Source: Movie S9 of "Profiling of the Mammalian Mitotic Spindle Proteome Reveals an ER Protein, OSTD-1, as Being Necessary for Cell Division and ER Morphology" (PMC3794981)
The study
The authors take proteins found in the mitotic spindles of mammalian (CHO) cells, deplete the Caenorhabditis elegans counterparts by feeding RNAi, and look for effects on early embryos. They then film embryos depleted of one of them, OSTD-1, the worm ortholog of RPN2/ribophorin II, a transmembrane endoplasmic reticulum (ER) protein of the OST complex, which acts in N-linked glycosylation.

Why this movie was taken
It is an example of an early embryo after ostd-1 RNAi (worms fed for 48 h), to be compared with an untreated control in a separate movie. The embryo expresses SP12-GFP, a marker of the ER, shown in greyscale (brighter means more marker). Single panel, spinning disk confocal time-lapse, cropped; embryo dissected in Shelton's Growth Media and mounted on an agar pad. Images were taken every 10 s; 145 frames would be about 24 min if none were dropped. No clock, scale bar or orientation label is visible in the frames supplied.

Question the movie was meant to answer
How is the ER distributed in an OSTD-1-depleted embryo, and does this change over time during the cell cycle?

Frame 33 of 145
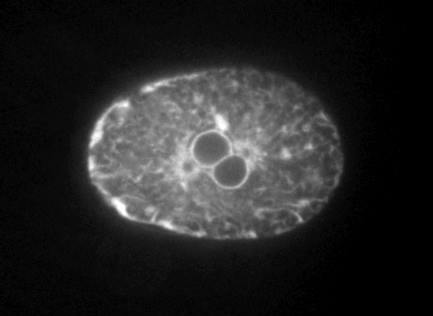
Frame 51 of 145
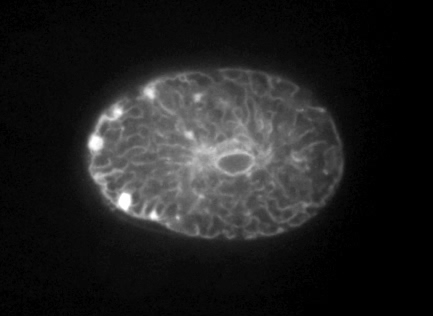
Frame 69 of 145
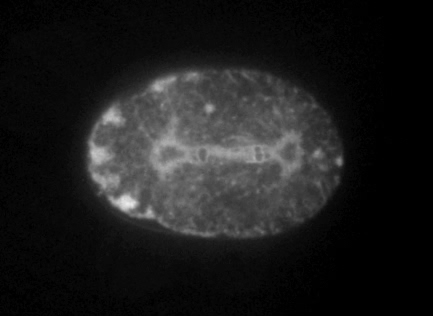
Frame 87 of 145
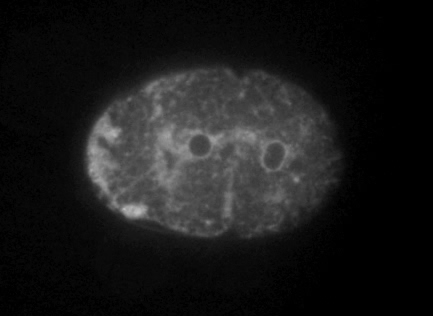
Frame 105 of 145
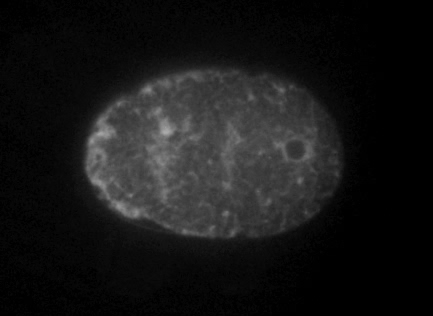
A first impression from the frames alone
Membrane between the pronuclei lingers, followed by a two-lobed posterior nucleus. Seen: two lens-shaped pronuclear profiles stay separated by a continuous SP12-GFP line while the spindle lengthens (frames 54-58), with lengthwise lines still present at frame 62. The posterior nucleus later re-forms with two side-by-side lobes (frames 75-79) and is still indented at frame 95. The anterior nucleus looks single in this plane. Established: in other zygotes, failure to open this partition keeps the parental genomes apart and yields paired nuclei. Inference: OSTD-1 loss may slow membrane remodelling or lamina disassembly, a nuclear-envelope effect separate from the cortical clumps.

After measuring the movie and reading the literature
Wall between parental nuclei opens late
In one worm embryo with less of the ER protein OSTD-1, the membrane wall seen between the egg and sperm nuclei was still there as the first spindle stretched, and one of the two daughter nuclei then formed with two lobes; in the one control embryo the wall opened earlier and both daughter nuclei were single.

What could not be tested comes first. The movie is one plane of one embryo with only an ER marker. There are no stacks, no chromosome, parental-genome or lamin label in the same embryo, and one SP12 control. A gap at another depth, the fate of each parental genome, and the role of OSTD-1 or the lamina are therefore open.

In a normal worm zygote the egg and sperm pronuclei lie side by side and their touching envelopes open about 30 s before anaphase, so the chromosomes mix and each daughter gets one nucleus. The control movie S8 shows this: the wall breaks in its centre at frame 42 and is gone from frame 43. Its contrast falls from 0.53 to 0.02 as the poles part from 63 to 71 px, and stays there to 96 px.

In the OSTD-1-depleted embryo (1 of 1 testable) the wall outlasts that stage: 0.58 at 66 px, 0.48 at 70, 0.23 at 78, 0.15 at 85. In the spindle centre it measures zero by frame 59, and the measure fails at 60-62; lengthwise strands there are seen only by eye. A bright line then divides the posterior chromosome space, and that nucleus re-forms as a figure-of-eight at frames 72-76 with a shallow dent until about 97. A waist appears in 22% of 23 frames and in none of 52 frames of the three comparison nuclei, but solidity does not separate them. The anterior nucleus is single. The observation is confirmed; the first reader's explanation is only partly supported.

Two ostd-1 histone movies examined (2 of 2) show a pair of nuclei in one of the two cells: S2 posterior, S5 anterior, after two-part anaphase masses. They have no membrane label, their metaphase plates look continuous, and pairing is one-sided, whereas failed opening would predict pairs at both poles. Karyomere fusion failure, the authors' reading, fits the one-sidedness as well, but not a wall present before spindle elongation. Both may act.

Figure 4H of the source shows the inner lines in this embryo without comment. The text reports envelopes that did not appear to break down only for S10 (1/41), and micronuclei in 11/14 two-cell embryos.

Failed opening with paired nuclei is an established class; the nearest opened paper is the PLK-1/lamin study. An OST-complex paper reports trailing DNA and micronuclei but, in the passages read, no wall. What would be new is the gene, on one embryo's direct evidence. I hold about 65% for late opening here and 35% for a regular OSTD-1 effect.

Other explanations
1. Gap present above or below the plane (20-25%). For: single plane; the spindle moves in z at f50-53, when one pronucleus nearly leaves the plane. Against: poles are mostly in focus at f55-62, and a compartment line follows. Needs stacks.
2. Karyomere (chromosome vesicle) fusion failure alone, the authors' reading (25%). For: small micronuclei in 11/14 two-cell embryos, several rounds per cell in S10, and one-sided pairs in main, S2 and S5. Against: does not explain a line already present before spindle elongation. May coexist.
3. Normal variation (10-15%). For: one SP12 control; control nuclei also start elongated, with a slight posterior notch at f64; solidity does not differ. Against: control waist never below 0.9 and a clean gap.
4. Indirect effect of weak pulling or slow cycle. For: pulling forces assist scission (PMC8956289); the source reports a slower cycle and tilted spindles. Against: this spindle elongates to 99 px and rocks. Not excluded as a contributor.
5. Late nuclear permeabilisation or poor chromosome alignment. Not testable with SP12 alone.

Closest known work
Nearest: PMC7544505 (passages opened). Lamin that PLK-1 cannot phosphorylate blocks the membrane gap in zygotes (0 of 12 form it) and gives paired nuclei. Same wall and same kind of outcome; there lamin, membrane and chromosomes are labelled and the gene differs. It also cites Audhya 2007 (Rab5 structuring the ER), Galy 2008 (gp210), Golden 2009 and Bahmanyar 2014 (phospholipid flux and ER sheets) for paired nuclei; these were not opened.
PMC8956289 (passages opened): normal scission about 30 s before anaphase onset, helped by pulling forces.
PMC3653792 (passages opened): ribo-1 and ostd-1 depletion gives trailing DNA, micronuclei and multinucleate cells, with mild ER change (ribo-1); no pronuclear wall in the passages seen. Its knockdown of ostd-1 was about 50%.
PMC10355831 (abstract only): PLK-1 and pore disassembly in zygotes.
Left as new: the gene (an OST subunit) and the wall's persistence in 1 of 1 testable embryos. The phenomenon is not new.

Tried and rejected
First midline metric returned 0 for obviously closed walls in both movies because its window was too narrow; replaced in a check. The septum-depth script failed on many frames and its septum values showed no contrast (ostd-1 posterior 0.01-0.04, control up to 0.09); not used as evidence. Solidity did not separate groups. S10 rejected as a repeat because its pronuclei separate. Symmetric pairing at both poles was not found in main, S2 or S5. Crops in checks partly saturated or missed the spindle. Not done within the call limit: scoring S7, opening control histone movies S1 and S4, opening Figure 2.

